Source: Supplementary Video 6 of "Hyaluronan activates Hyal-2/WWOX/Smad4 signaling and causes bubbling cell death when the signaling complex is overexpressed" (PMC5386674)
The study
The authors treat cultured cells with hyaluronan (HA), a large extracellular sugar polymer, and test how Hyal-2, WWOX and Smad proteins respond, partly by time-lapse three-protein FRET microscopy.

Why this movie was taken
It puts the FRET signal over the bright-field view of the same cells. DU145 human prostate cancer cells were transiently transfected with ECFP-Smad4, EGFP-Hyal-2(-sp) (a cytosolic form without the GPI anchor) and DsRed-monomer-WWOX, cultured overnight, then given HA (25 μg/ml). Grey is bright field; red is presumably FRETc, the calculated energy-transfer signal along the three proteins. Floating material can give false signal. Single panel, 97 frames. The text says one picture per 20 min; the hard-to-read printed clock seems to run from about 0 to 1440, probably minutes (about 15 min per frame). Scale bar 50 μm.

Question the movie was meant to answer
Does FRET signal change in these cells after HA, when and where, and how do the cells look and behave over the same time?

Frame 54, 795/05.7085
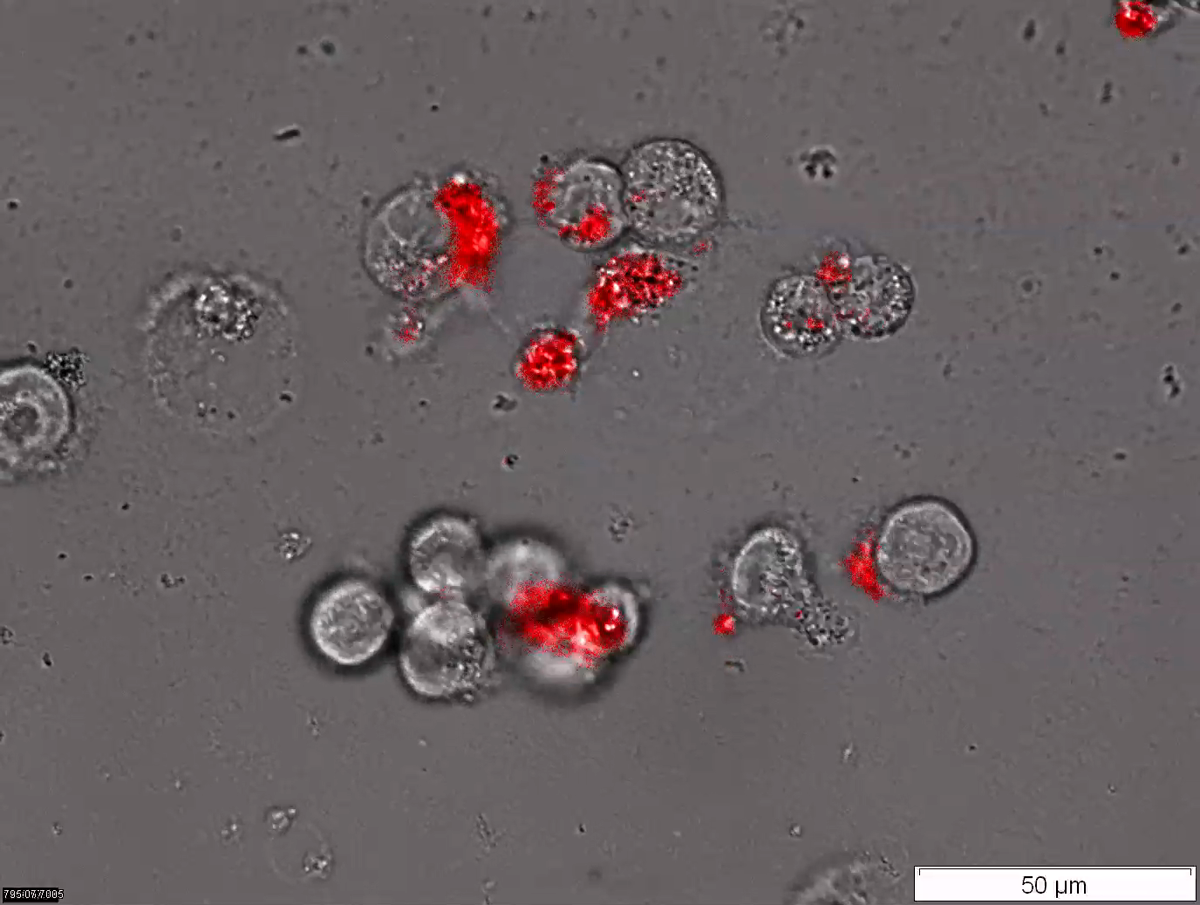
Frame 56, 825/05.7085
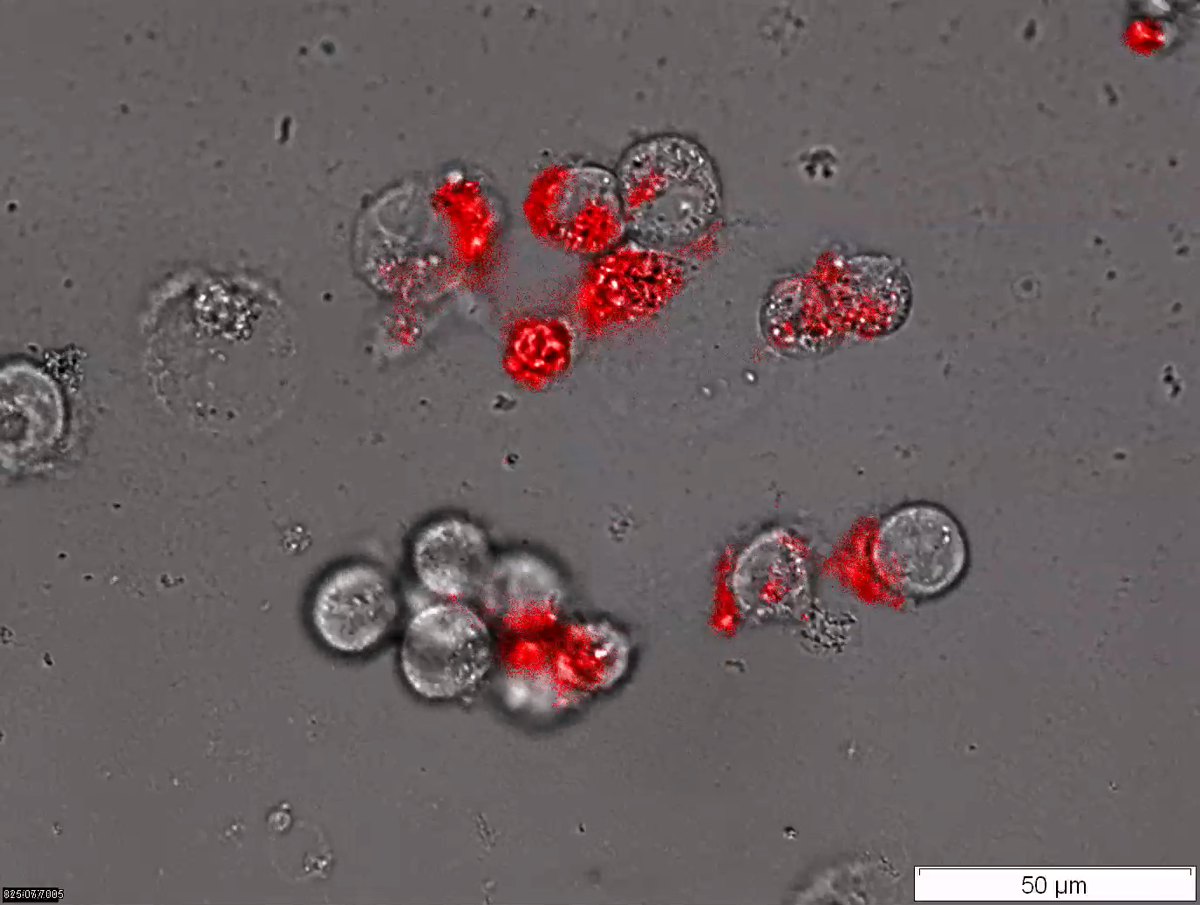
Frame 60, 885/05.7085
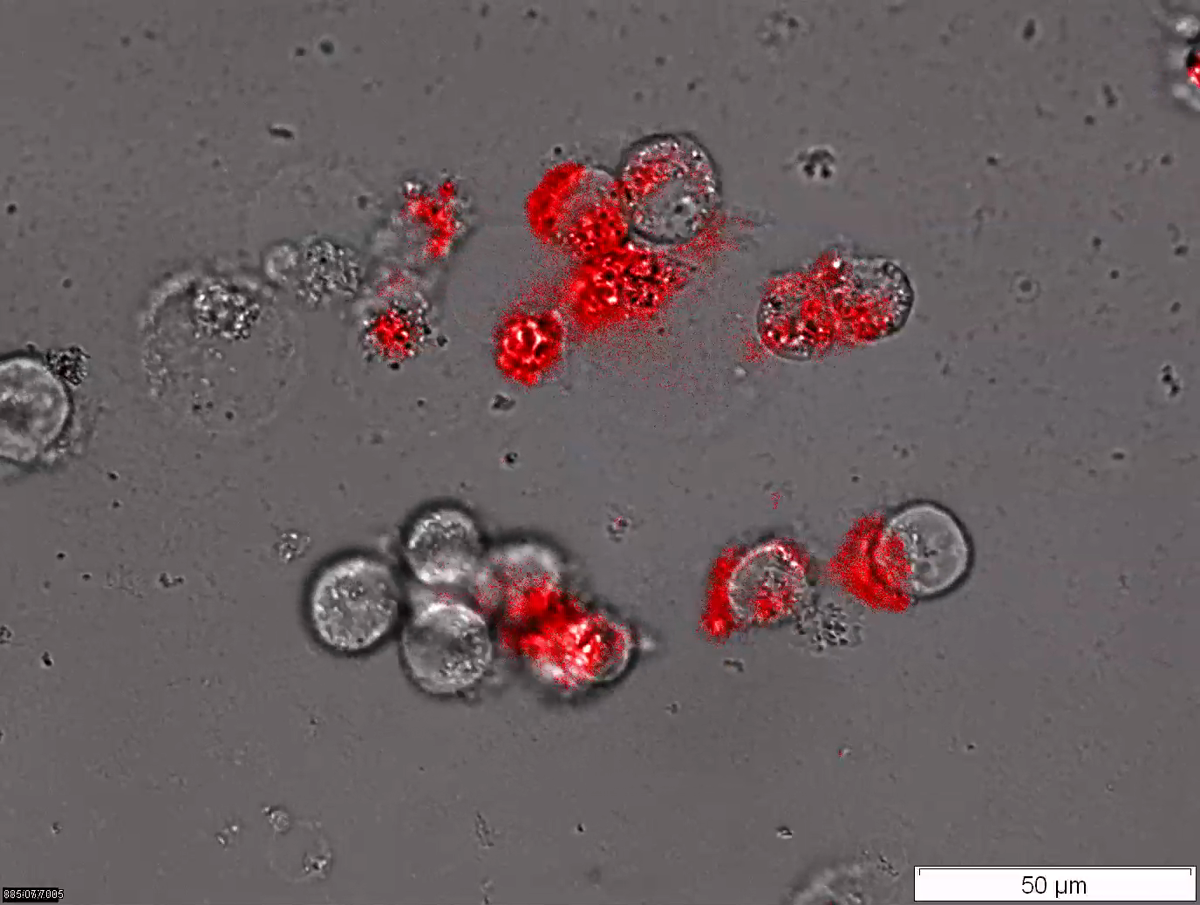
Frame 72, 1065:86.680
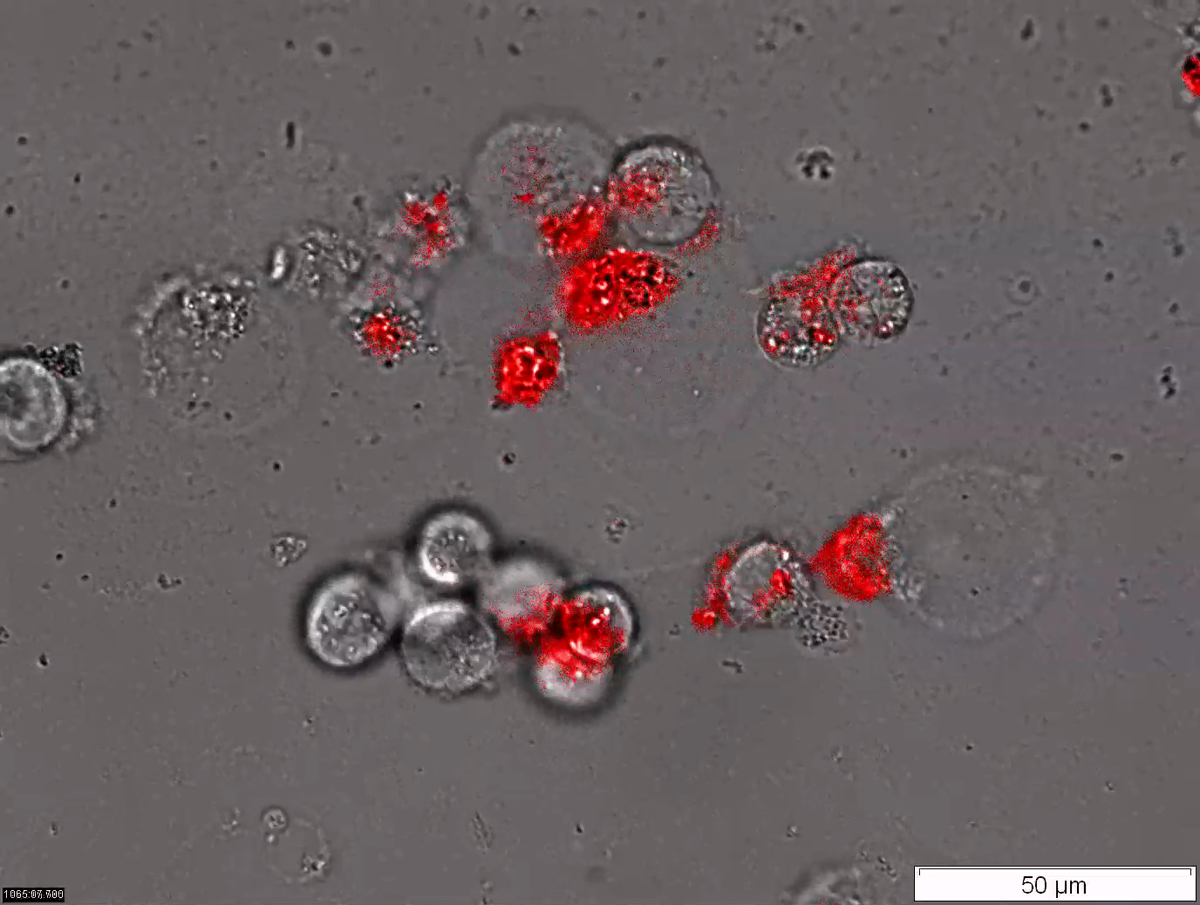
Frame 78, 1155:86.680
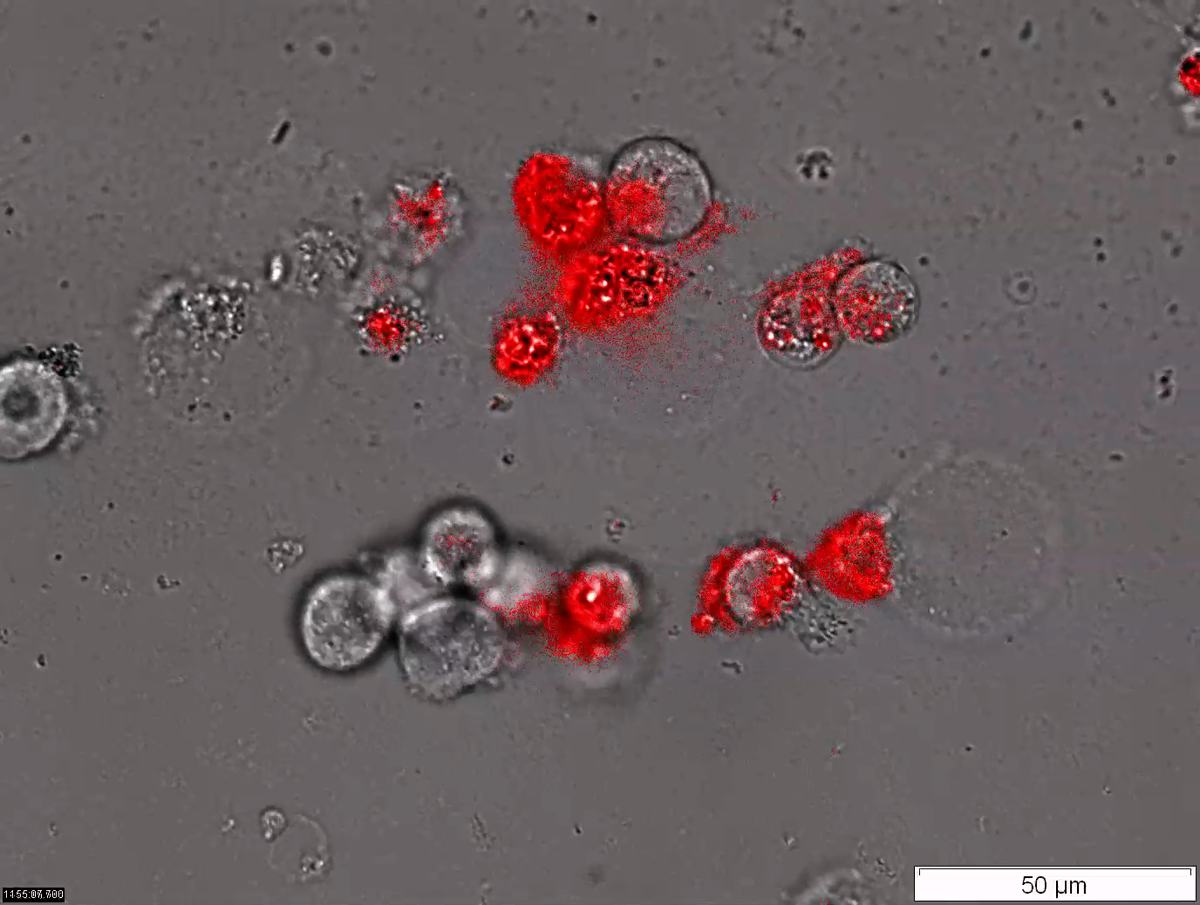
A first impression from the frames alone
A one-sided FRETc cap beside a smooth, nearly dark body precedes ballooning by hours. FRETc-positive material gathers on one side of the smooth right-hand cell from about frame 50, and the cell balloons between frames 66 and 69. The arched-pair cell gains its crescent around frames 54-56 and clears by frames 69-72. Its partner carries signal on one side from about frame 56 and clears after about frame 85. In each case the cap faces a neighbour, and the watery part grows on the other side. Inference: cytoplasm may segregate into a protein-rich cap and a watery compartment long before visible failure, so the cap could predict ballooning. The lone cell ballooned with no FRETc, so the cap cannot be a required step.

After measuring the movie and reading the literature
One cell's red cap preceded its ballooning
In one of six cells seen to balloon in this movie, labelled protein signal gathered on one side about three hours earlier and stayed put while the unlabelled side swelled, but similar caps also sit on cells that never balloon.

The prediction that a red cap foretells ballooning is not supported, and the tests that would establish segregation inside one cell (z-stack, membrane, nuclear and volume markers, blind scoring) cannot be run here. What survives is one clear sequence, in 1 of 6 openings examined.

That cell, at the right, is a round granular body until about frame 47, with only a faint ruffled fringe on its left. Red appears there at 48, reaches half its final area at 56 and then holds near 4,600-5,000 pixels. Between 67 and 68 the red-poor body opens into a pale balloon. The inner edge of the cap lies at x = 895 before, during and just after, and moves only a few pixels later. So the division between what stays and what balloons was visible roughly two and a half hours earlier. That both parts are one cell is inferred; a watery or nuclear compartment is untested.

Other cells do not repeat it cleanly. In arch left the crescent lies partly on the free side, the bubble passes through it, and red area falls by a third at 70-72. In the upper top-left cell red falls from 3,141 to 1,374 pixels on opening, and the red mass had earlier lain beside the cell below. The arch-left cell's partner never opens by frame 97. The lone cell ballooned with no red.

Caps are also found without ballooning: 2 of 2 signal-bearing cells in Video 2, and the lower-right cell here, which condenses.

Timing is partly shared. Red reaches half-rise at 53-57 in six regions, whether or not they open. At 72-73, red falls and then recovers in 7 of 7 regions, which points to acquisition or processing. The earlier rise is not a single gain change, because already-red pixels rise in some regions and fall in others. Cap onset should not be read as a private clock for each cell.

Video 5, the same field as DeltaF/F, hardly shows the cap and cannot confirm it.

The paper already prints the end state of this cell in Figure 7H right and an early-cap still on supplement page 12, and calls the death bubbling. It does not describe the order or the boundary in the passages read. Earlier bubbling work has EGFP entering the bubble; here displayed FRETc stays out. The new part is small: one cell, one sequence, mechanism unknown.

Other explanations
(1) Shared change in FRETc calculation, plane or threshold reveals an asymmetric pool already there. For: near-synchronous onset, dip and recovery in 7 of 7 regions, haze outside cells. Against: onset change is not one common gain, background stays zero, growth starts at 48. ~50% that it contributes to timing; it does not explain the stable edge.
(2) Ordinary cytoplasm beside a rounded or swelling nucleus, or spread cytoplasm in focus beside a tall body. For: like crescents on living cells in Video 2 and Fig 7H left; authors define the bubble as nuclear. Against: before 48 the whole cell looked like one round granular body. ~30%.
(3) Cap is a neighbour, fragment or debris. For: red lobes move round this cell at 2-29, the top-left red mass shifts between cells, and the paper warns of floating dead cells. Against: only a faint ruffled fringe is at the site at 44-47, and cap and ghost stay joined to 97. ~20%.
(4) Fixed processing mask. The edge moves ~15 px with the cap and does not follow the frame-1 outline. <5%.
These overlap and need not sum to one.

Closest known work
Nearest: PMC5386674 (source; passages opened) pictures the end state of this very cell and names it bubbling cell death. Left as new: only the order in one cell, cap and boundary before opening, and the boundary's persistence.
PMC5864757 (passages opened): same group, re-presents the DU145 experiment; no cap in passages read.
PMC5138198 (passages opened): review of the same result; no cap in passages read.
PMC4480731 (passages opened): UV/cold-shock bubbling in COS7; there nuclear EGFP and LC3 go into the bubble, here displayed FRETc stays out; trigger, cell and readout differ.
PMC4950269: tried, unavailable.
PMC3513597 (search opening only): oncotic swelling and blebbing. PMC13083957 and PMC7817837 (search openings only): altered or compartmentalised cytoplasm in blebs.

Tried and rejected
Upper top-left cell as a second clean example: withdrawn, since red fell by more than half on opening and its owner is unclear. Uniform display-gain step at 53-58: not supported by already-red pixels, though a shared dip at 72-73 is real. Fixed mask rejected. First circle fit hit its search bounds; rerun noisy. Debris registration unstable, so drift not measured; focus index too noisy to exclude a small focus change. Triangle and small-round onset values ignored because ROIs were misplaced. Video 5 as independent support rejected: right-cell r = -0.27 with merged red, and its signal covers 16-31% of red pixels inside the frame-1 outlines against 66-75% outside, as DeltaF/F normalisation could give (inference). Videos 3, 4 and 7-10 not opened; by caption FRETc only, so unable to show ballooning.

